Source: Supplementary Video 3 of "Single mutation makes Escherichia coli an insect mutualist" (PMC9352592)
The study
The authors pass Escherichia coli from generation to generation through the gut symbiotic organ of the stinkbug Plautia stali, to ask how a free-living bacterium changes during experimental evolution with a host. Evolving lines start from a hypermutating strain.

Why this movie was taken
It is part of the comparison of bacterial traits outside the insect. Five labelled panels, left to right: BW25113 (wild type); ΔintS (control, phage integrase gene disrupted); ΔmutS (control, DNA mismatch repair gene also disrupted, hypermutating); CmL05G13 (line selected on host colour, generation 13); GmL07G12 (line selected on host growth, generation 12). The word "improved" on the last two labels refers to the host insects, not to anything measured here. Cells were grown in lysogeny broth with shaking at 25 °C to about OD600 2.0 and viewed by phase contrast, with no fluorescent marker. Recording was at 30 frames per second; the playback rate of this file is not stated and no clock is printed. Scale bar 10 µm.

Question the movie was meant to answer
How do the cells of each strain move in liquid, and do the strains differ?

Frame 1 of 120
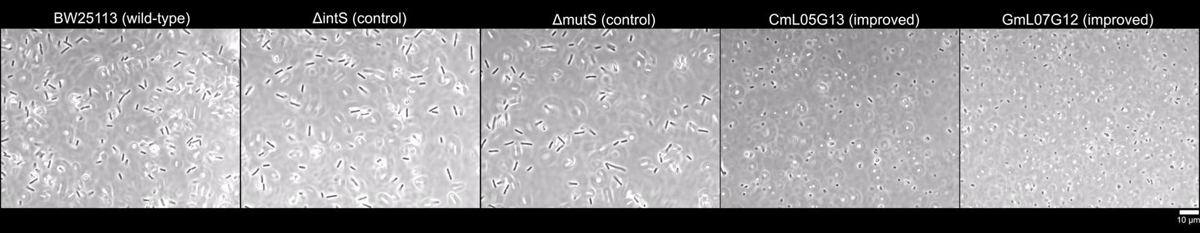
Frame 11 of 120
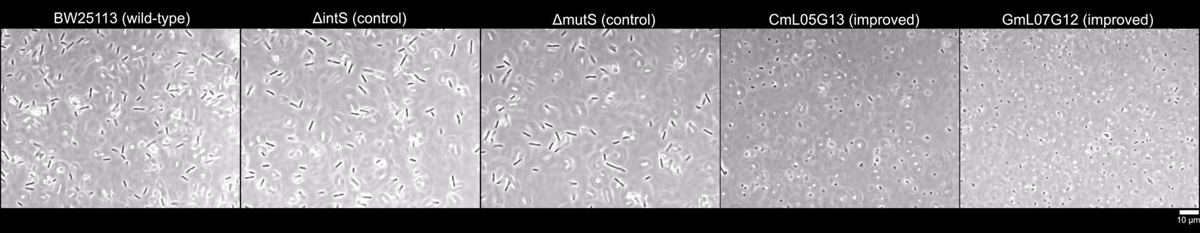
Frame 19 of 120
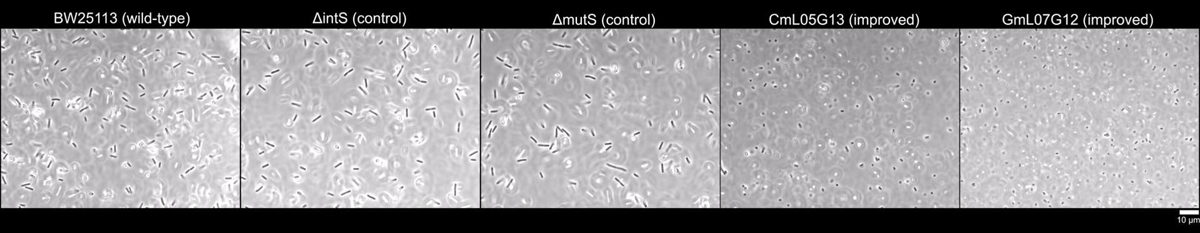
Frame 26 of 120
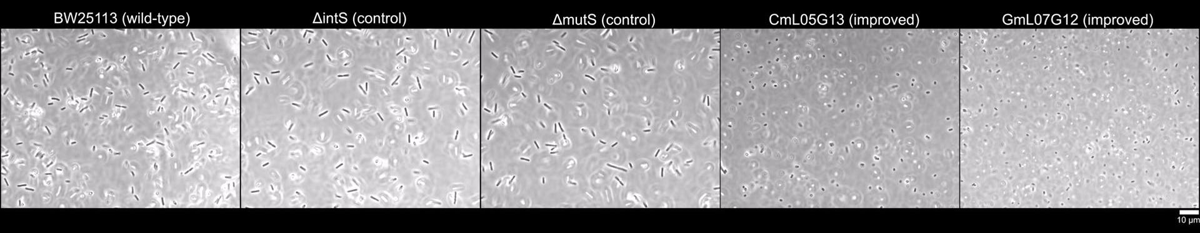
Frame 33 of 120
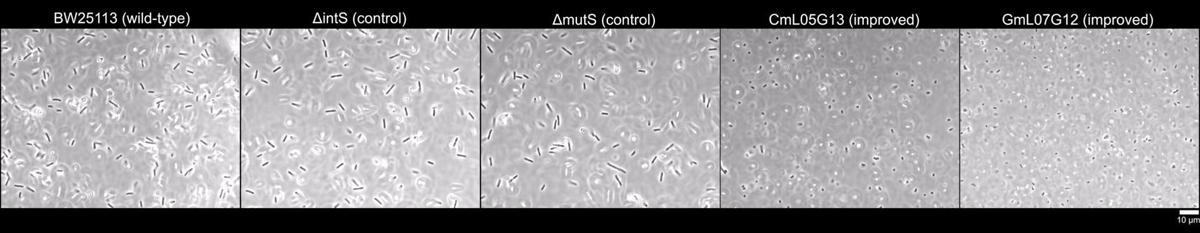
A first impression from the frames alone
Both separately selected lines combine tiny, dot-like cells with no visible swimming. Lines selected on different host traits (colour and growth) show the same pair of changes: very short cells and no directed run in any of the 40 to 50 cells followed per panel. ΔmutS keeps rods and swims, so the hypermutator deletion alone does not explain it. Parallel change in two lines suggests a shared regulatory route. cAMP-CRP is a known activator of flhDC and also affects growth and cell size, so one regulatory lesion could produce both traits. That link is inference. Separate mutations, or loss of traits not needed in the host, remain possible.

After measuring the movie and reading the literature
Evolved lines: tiny cells that do not swim
Two E. coli lines evolved separately in a stinkbug gut have cells about half the normal length that only jiggle by Brownian motion; the source paper already reports this, traces it to mutations in one regulatory pathway, and largely reproduces it with single engineered mutations.

The first reader's description is correct. In this movie the three control strains are rods about 3.3-4 µm long; the two host-evolved lines are short ovals of about 2.0 and 1.8 µm, with aspect ratio 1.65 against 3.3-3.9. The tracker that finds directed runs in 98/221 wild-type, 66/139 ΔintS and 60/113 ΔmutS tracks finds 0/92 in CmL05G13 and 0/113 in GmL07G12. The evolved cells move as passive particles, with a mean squared displacement exponent near 1 and negligible drift. Against this, tracking blurred bright objects raised four alarms in each evolved panel; viewed one by one, they look like tracking swaps or halo jumps. One short field per line cannot exclude rare swimmers, but the paper counts 0% in 8 of 8 cultures of each line.

The movie shows the traits, not their cause. The cause suggested by the first reader, one regulatory route with cAMP-CRP as candidate, is the main result of the source paper. CmL05 carries a frameshift in cyaA, the enzyme that makes cAMP, and GmL07 a leucine-to-proline change in the cAMP-binding region of crp. Put singly into a non-evolved background, ΔcyaA gives CmL05-sized cells and no swimmers in 8 of 8 cultures; crp221T>C gives shorter cells and about 2-10% swimmers, against 25-68% in ΔintS. Both improve the host. Nothing in the finding goes beyond the paper.

Cautions. The routes from CRP to size and to swimming are not dissected, and flhDC is not among the plotted genes. I found no repair of either gene inside its evolved line with size and motility measured. The crp change alone leaves cells clearly longer than GmL07G12, so that line may need other changes (inference). Cultures were matched by optical density although the evolved lines grow more slowly, and CmL05 cells growing under flow in Video 2 look like short rods, so growth stage may add to the small size. Whether losing motility itself helps the host is untested in what I read; follow-up work states that loss of the downstream gene tnaA is enough for host benefit, which suggests a side effect (inference).

Verdict: real, correctly interpreted for these two lines, already reported by the authors. Low interest as a new finding.

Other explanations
1. Unrelated mutations in each line. For: many variants fixed in each line (1,052 across four lines), with six others besides cyaA and eight besides crp appearing together with improvement. Against: single engineered lesions reproduce both traits, fully (cyaA) or in part (crp). As main cause 0.04.
2. ΔmutS background alone. Against: ΔmutS keeps long rods, 60/113 running tracks. 0.01.
3. Growth stage. For: evolved lines reach only about OD 0.6-0.9 at 13 h, so equal OD is not equal age; CmL05 looks more rod-like in Video 2. Against as sole cause: 0% in 8 of 8 cultures per line, and ΔcyaA, growing faster, also 0%. Sole cause 0.03; contributor to size about 0.4.
4. Focus, magnification, drift or tracking failure. Against: 0 runs in 92 and 113 tracks, diffusive MSD, control swimmers found by the same code, independent counts in Fig. 4. For: eight bright-object alarms, rejected by eye. 0.01.
5. Direct selection against motility in the host. Untested. Follow-up work states that loss of tnaA alone gives host benefit, which makes motility loss more likely a by-product (inference; tnaA motility not seen). 0.1.

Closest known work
Nearest: PMC9352592, the source (opened): same lines, traits, movie and mechanism. Nothing in the finding is left as new.
PMC12977542 (opened by search terms): follow-up; states that ΔcyaA, Δcrp and ΔtnaA each make E. coli mutualistic and that cyaA acts through tnaA and tryptophan. No text match for motility or cell size.
PMC11389372 and PMC13343899 (opened by search terms): evolved or engineered symbiotic E. coli; no match for motility or cell size.
PMC9431438 (opened): parallel gain, not loss, of motility in aged cultures.
PMC12237405 (opened by search terms): CRP/cAMP in persisters; no match for size or motility.
PMC3946378 (seen in search only): Salmonella flhDC promoters and CRP; background.

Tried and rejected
First tracking script returned no output and was replaced. Eight apparent bright-object runs in the evolved panels were inspected and rejected. Automatic lengths in Video 2 went against smaller CmL cells but came from merged or broken outlines, few frames and an unclear scale bar, so not used either way. Searches for separate reports of cAMP-CRP control of E. coli cell length found nothing directly on point; a search for the tnaA paper itself found only the follow-up.

